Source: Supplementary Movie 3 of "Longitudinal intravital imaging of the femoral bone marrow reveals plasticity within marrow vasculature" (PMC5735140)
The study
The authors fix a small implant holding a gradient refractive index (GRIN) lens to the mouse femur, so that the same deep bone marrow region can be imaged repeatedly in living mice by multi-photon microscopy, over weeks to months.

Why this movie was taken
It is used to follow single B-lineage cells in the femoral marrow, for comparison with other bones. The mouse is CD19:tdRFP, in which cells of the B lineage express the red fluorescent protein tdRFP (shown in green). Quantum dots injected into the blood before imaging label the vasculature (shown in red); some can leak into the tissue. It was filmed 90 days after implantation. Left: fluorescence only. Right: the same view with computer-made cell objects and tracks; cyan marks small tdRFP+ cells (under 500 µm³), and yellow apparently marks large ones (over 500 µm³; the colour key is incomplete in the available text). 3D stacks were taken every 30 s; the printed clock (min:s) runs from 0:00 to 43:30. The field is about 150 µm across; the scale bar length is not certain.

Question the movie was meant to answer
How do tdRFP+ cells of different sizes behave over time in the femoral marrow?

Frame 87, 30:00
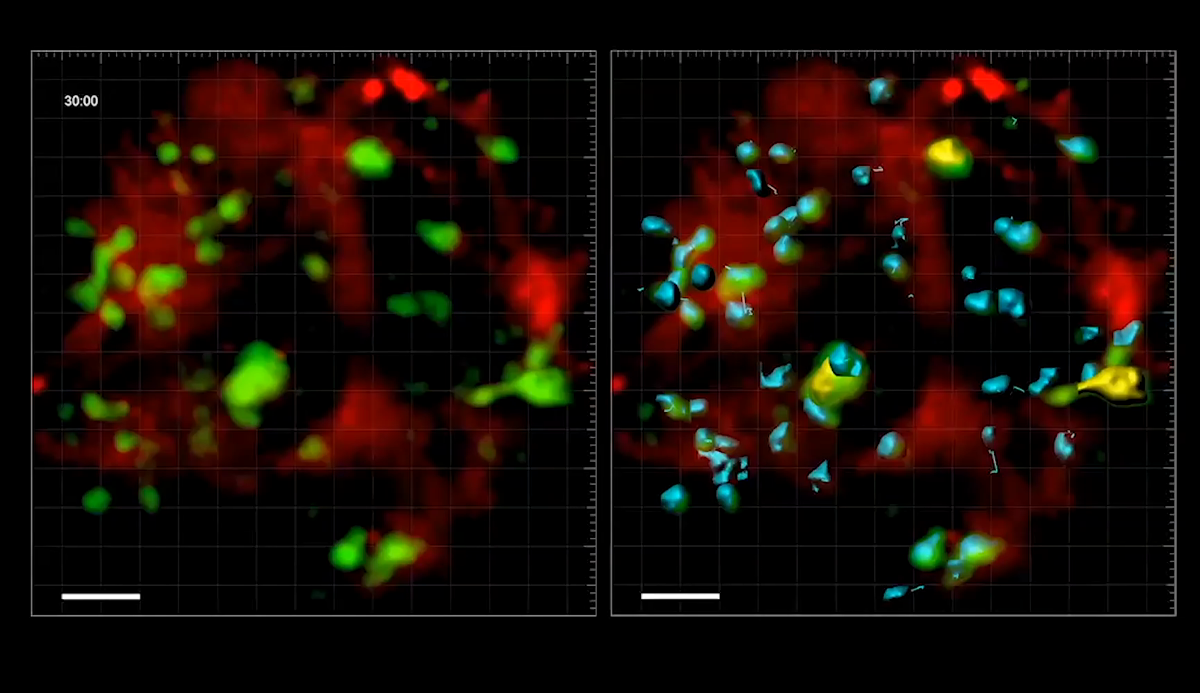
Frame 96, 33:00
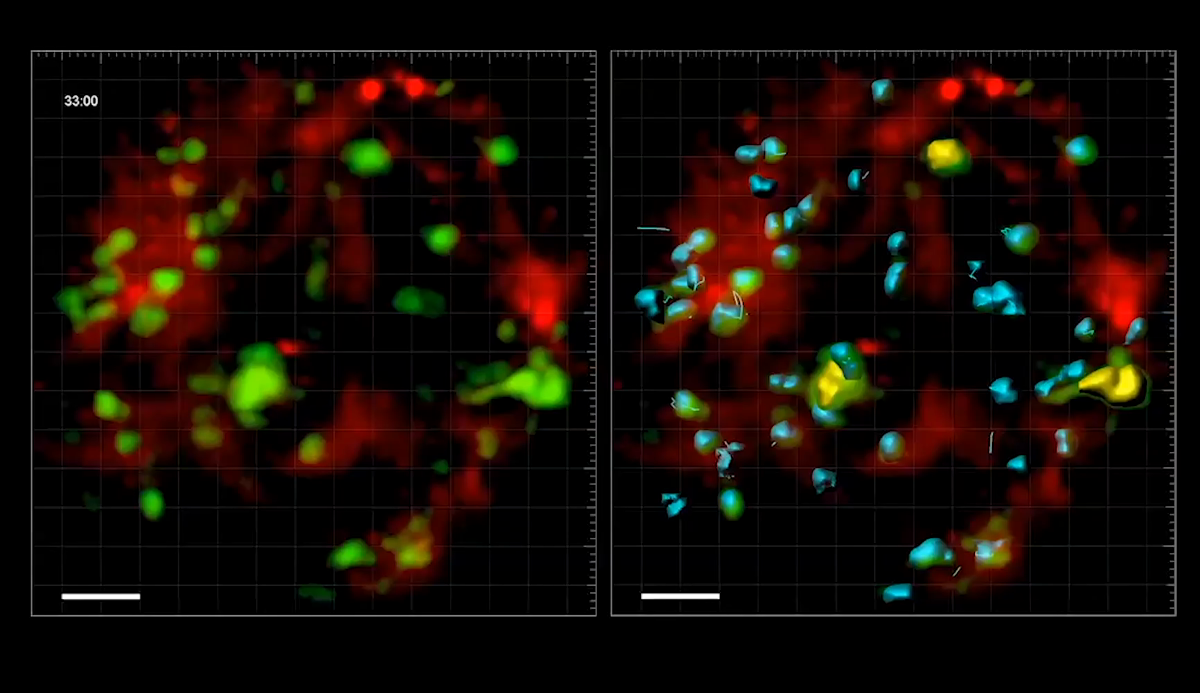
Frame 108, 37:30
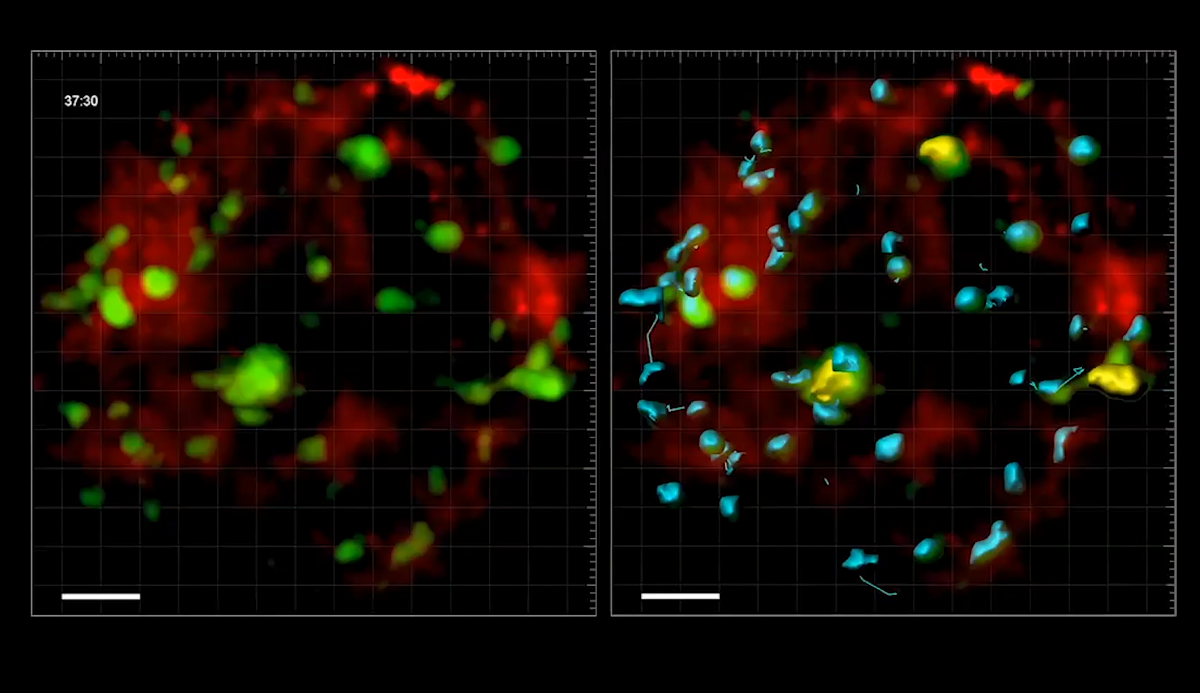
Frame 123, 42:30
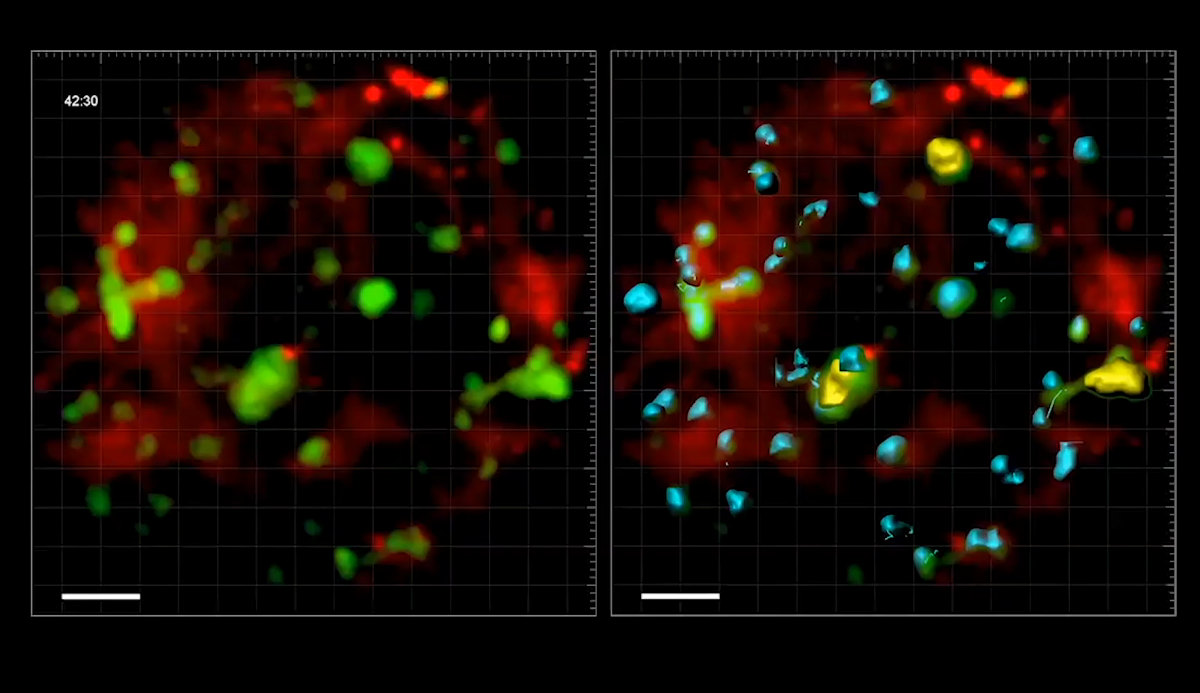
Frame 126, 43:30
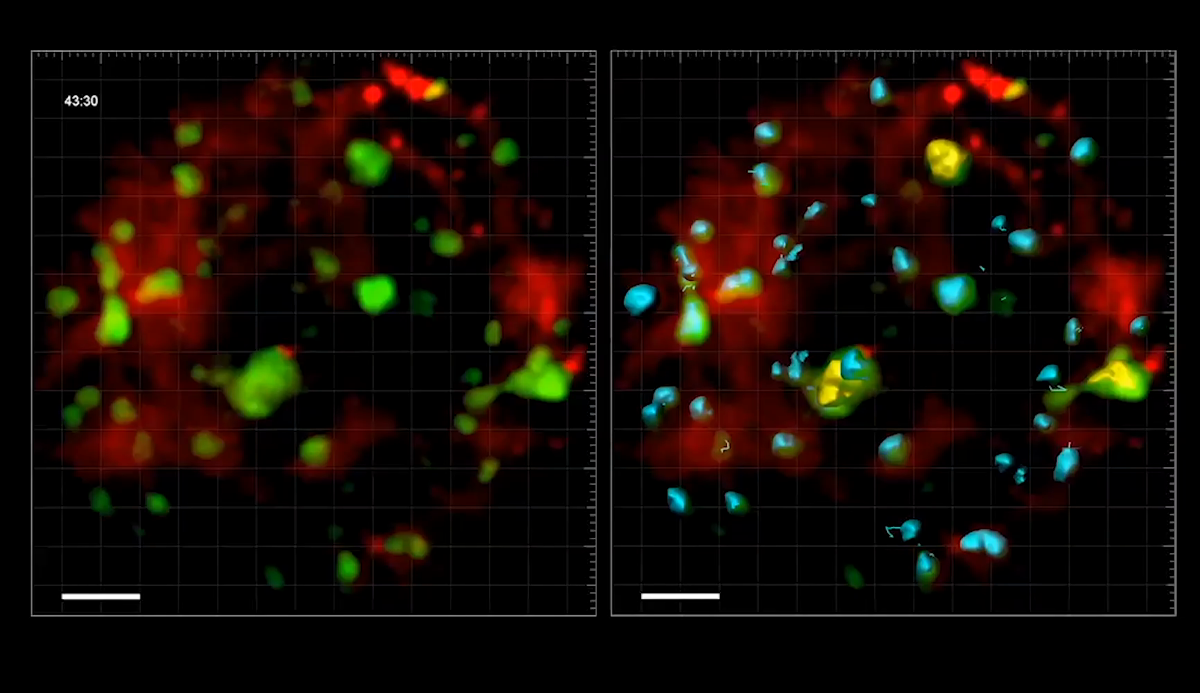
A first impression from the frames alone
A focal quantum-dot-bright spot sits where the small tdRFP+ cells repeatedly meet and part. Frames: a small patch of quantum-dot signal, brighter than the rest of the vessel, shows between the same small tdRFP+ cells when they are apart (33:00, 36:00, 39:30, 43:30). It is hidden or reduced when they bridge (35:00, 42:00-42:30). The notes treat this signal only as something that confuses the bridge. Inference: the cells may gather at a fixed partner, such as a perivascular macrophage or a sinusoidal endothelial cell that has taken up label. They would then be visiting a shared hub, not sticking to one another. Alternatively, cells inside the lumen displace labelled plasma as they close and let it back as they part, which would place them inside the vessel. A plain alternative is that tdRFP signal masks the label in the rendered view.

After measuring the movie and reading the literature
Vessel dye spot stays bright as cells meet
A bright spot of blood-vessel dye lies where two green B-lineage cells meet and part, but it is already there before they meet, and any dimming when they touch is no more than green cells cause elsewhere over the same vessel.

What cannot be tested comes first: the movie is a rendered projection without depth, so whether spot and cells touch is unknown.

The claim was that a focal quantum-dot patch lies where small tdRFP+ cells meet, showing when they part and fading when they bridge, as at a shared hub or by displaced plasma.

The patch is real. In the left plexus, red is locally brightest at about (143,288) px. It is not tied to these cells or to frames 90-126. In the early stacks, which were not used to choose the site, it ranks above 92% of plexus pixels in 23 of 23 uncovered stacks.

The fading is weak and not special. In displayed red there is none: maximum red between the cells is 188 in 5 bridged stacks and 194 in 17 apart (P 0.63), and gap length does not predict it. Hue changes because green is drawn over red. One measurement went against me. Green bleeds into red, and after I subtracted this, hub red was 154 bridged and 168 apart (P 0.02, treating stacks from two episodes as independent). Yet the same corrected dip appears under green cells across the plexus: median -18.8 over 159 points, hub -18.4. Masking, imperfect crosstalk correction or cells displacing dye could each cause it; without depth they cannot be told apart. Nothing marks this spot out.

Two of four cited 'apart' times, 33:00 and 39:30, are single-stack flashes. The same place flashed at frames 1, 12, 24 and 32, before the meetings, and other places flashed too. Labelled material in transit is my inference.

Steady bright patches are ordinary: the same criterion finds 6, 7 and 3 in Movies 4, 5 and 6 and 8 here. Figure 1 and Supplementary Fig. 6 also show uneven Qdot vessels. Why this part is bright is untested; it is also somewhat brighter late (189 against 168), which is unexplained and partly biased by how the site was chosen.

A dye-loaded macrophage or endothelial cell stays possible, since liver cells take up Qdots, and green cells lie there often (80th percentile of plexus points), but no outline or marker supports it. B cells held in marrow sinusoids are known. The paper shows this field type in Fig. 4b and, in the passages read, does not discuss the spot. For this one site in one movie, I judge the hub reading unsupported and the fading a display effect no greater than elsewhere in the plexus.

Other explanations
1) Cells within the lumen displacing labelled plasma: about 10%, raised after a check. For: the corrected dip on bridging (154 against 168). Against: the same dip occurs across the plexus, so it is not special to this pair; masking, crosstalk estimation and displacement cannot be separated without depth. Needed and not possible: unmixed z-stacks.
2) Perivascular macrophage or endothelial cell loaded with Qdots as a hub: about 8%. For: fixed place, permanently bright, green occupancy at the 80th percentile of plexus points overall and 87th late; Qdot uptake by liver endothelial and Kupffer cells is printed. Against: occupancy is not exceptional and the brightness blends into the plexus with no cell outline. Needed and not possible: a cell marker.
3) Local scan or display artefact for the steady spot: about 7%. Three flashes (frames 1, 12, 114) are wider than tall, which suits an object moving during the scan (inference), but that concerns the flashes only.

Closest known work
Nearest: PMC5735140 (opened in passages): same data, uneven Qdot vessels and leakage; it does not discuss this spot in the passages read. PMC2823786 (opened): immature B cells are briefly held in marrow sinusoids, so green cells in or over a sinusoid are expected; no dye spot or pairwise meeting. PMC4311637 (opened): injected Qdots found in liver endothelial and Kupffer cells; different organ, fixed tissue. PMC11466647 (opened): plasma-cell motility and blood flow in tibia marrow; no such spot in the passages read. Other hits seen as abstracts only. Left as new: nothing that the evidence supports.

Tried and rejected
Hub red against green with circular-shift null; gap tracing; bridged against apart, raw and crosstalk-corrected; cover contrast over a plexus grid, raw and corrected; flash detection; hub occupancy; bright-patch count in three movies. Controls: the flash detector found the obvious saturated blob at frame 7, and the crosstalk measure found the rise over cells outside vessels. Rejected from my first report: that hub red does not fall at all; this holds only before crosstalk subtraction. The crosstalk estimate comes from outside vessels and has a wide spread, so the size of the dip is uncertain.

